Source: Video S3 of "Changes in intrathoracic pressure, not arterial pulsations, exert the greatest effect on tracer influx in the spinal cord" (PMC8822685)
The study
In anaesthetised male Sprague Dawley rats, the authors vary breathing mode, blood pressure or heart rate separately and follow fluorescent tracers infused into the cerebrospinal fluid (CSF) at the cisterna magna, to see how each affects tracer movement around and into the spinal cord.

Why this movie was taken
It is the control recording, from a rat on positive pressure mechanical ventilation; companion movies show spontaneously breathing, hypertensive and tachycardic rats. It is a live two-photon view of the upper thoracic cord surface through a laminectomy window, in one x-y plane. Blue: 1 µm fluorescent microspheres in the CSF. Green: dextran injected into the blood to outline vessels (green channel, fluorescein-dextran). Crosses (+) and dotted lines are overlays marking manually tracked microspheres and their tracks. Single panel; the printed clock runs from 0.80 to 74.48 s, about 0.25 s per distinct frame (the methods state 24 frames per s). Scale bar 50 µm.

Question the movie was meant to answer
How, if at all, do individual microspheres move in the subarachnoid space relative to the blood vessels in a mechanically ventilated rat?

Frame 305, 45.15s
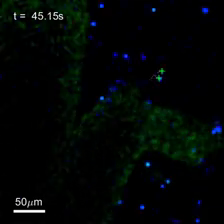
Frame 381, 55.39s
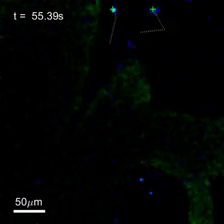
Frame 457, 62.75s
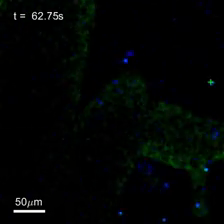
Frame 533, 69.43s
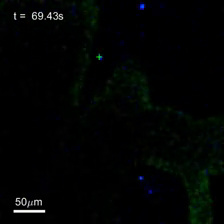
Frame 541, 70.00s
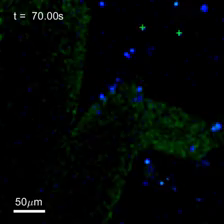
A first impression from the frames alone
A microsphere appears to be captured on the branch during the recording and stays until the end. Seen in frames: the sampled narrow-branch or branch-free views up to 36.64 s (1.92, 9.11, 9.56, 18.67, 35.67, 36.64 s) show no bead on the branch, although the branch-point bead or lower beads are in view. At 37.67 s a bead lies roughly 15-20 µm away. By 39.28 s one sits at the branch, and a bead is back near that place at 41.56, 43.56, 52.60, 56.00, 62.75, 64.56, 72.43 and 74.48 s, shifting with the tissue. The earlier notes treat it as retained but do not record that it was absent at first. Inference: this is an adhesion event caught live, so retention continues while free beads oscillate, and the mobile pool is depleted over tens of seconds. The 37.67 s bead may not be the one that stuck. Slow focal drift exposing an already attached bead is the main alternative.

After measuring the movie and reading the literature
A drifting bead sticks to a spinal vessel
In one ventilated rat, one 1 µm bead in the spinal fluid settles at the side of a small surface vessel about 38 seconds into the recording and then moves only with that vessel for the remaining 36 seconds, at a spot that had been empty.

What cannot be tested comes first: there is one plane, one animal and no z-stack, so what holds the bead is unknown, and the companion movies do not repeat the event (0 of 3; two are not testable). The reader's further idea, that capture drains the mobile pool, came out against: free-bead counts show no decline.

The capture itself is well supported. Breathing and pulse move the cord through the imaging plane each cycle, which makes sparse stills treacherous but lets the same depths be compared before and after. I ordered frames by the shape of the vessels. At mid-depth the branch site holds a bead in 1 of 75 frames before frame 233 and 121 of 122 from frame 244, while an attached bead at the neighbouring junction is present in 74 of 75 and 122 of 122. Pairing 216 later frames with their most similar earlier sections finds the branch bead in 1 partner and the junction bead in 197. The match is slightly looser than among later frames, but slow focal drift does not explain it.

The arrival is visible too. Over clock 37.67 to 38.11 s a bead 16-19 µm away jumps 15-17 px between sections, reaches the branch, and then steps only 1.4-2.8 px. Its later scatter matches that of the older attached bead. Other beads passed the same spot and left. That the approaching bead is the one that stayed is inferred: the chain is short and the bead is dim in two frames.

Two other sites in the same movie also gain a static bead in matched sections: 1 of 178 frames before against 112 of 151 after, and 0 of 69 against 56 of 69. Their arrivals were not followed, and with a tight position criterion they are seen in only about half of later frames.

In the hypertensive movie a bead that seems to appear does so when the depth changes, which is what the rival looks like.

The source paper excluded static beads; the passages read do not mention beads becoming static, and its Fig. 3 shows only 1.92-2.00 s of this movie. The phenomenon is familiar in brain work: Mestre and colleagues state that a few microspheres adhere to the perivascular wall and stay, and Raghunandan and colleagues mask them. What remains is one cleanly timed spinal example of a known nuisance, useful as a caution when only moving beads are analysed.

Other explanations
Slow focal drift exposing an already attached bead: about 3%. The plane sweeps the same depths each cycle before and after, and the control bead is unchanged. S5 shows what focal shift looks like: a bead appears near frame 790 as the vessel outline changes and vanishes when the section returns.
Different beads visiting the site in turn: about 2%. Occupancy 121 of 122 and fixed-bead jitter argue against; passers-by at frames 143-144 and 212 lasted 1-2 frames.
Held in a local stagnant pocket or by a strand without sticking to the vessel: about 10-15%, a variant of capture; not separable in one plane.
Overlay, splice or display artefact: under 1%. No cross on the bead in the frames inspected; vessel and control bead are continuous.
Bead inside the lumen: unlikely; it is fixed at the edge and beads were given into CSF.

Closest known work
Nearest: PMC6242982 (Mestre 2018; opened, keyword passages). Two-photon of cisternally infused microspheres at mouse pial arteries; states that a small percentage aggregate and adhere to the perivascular wall and remain for the experiment; stuck particles were not increased by hypertension; flow is nearly stagnant inside bifurcations. Same: cisternal beads sticking for good at vessel walls. Differs: mouse brain perivascular space. Left as new: one timed arrival, section-matched, on a rat spinal surface vessel.
PMC7979157 (Raghunandan 2021; opened, keyword passages): masks stagnant particles adhered to the artery or outer perivascular wall. Same phenomenon, treated as a nuisance.
PMC6715675 (opened, keyword passages): 100 nm particles retained in mouse spinal leptomeninges over 3 weeks. Same: retention on spinal leptomeninges. Differs: no live arrival shown in the passages read; smaller, coated particles.
PMC13403395 (keyword search only): no match for microsphere, stuck, adhere or two-photon.

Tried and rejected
Focal drift: rejected by phase bins and nearest-section matching with a control bead. Depletion of the mobile pool: no decline. Repetition in S4-S6: none found at constant focus. Backward clock: explained by a dropped zero in the decimals. Growth of the right-edge bead cluster: not scored, cut by the frame edge.

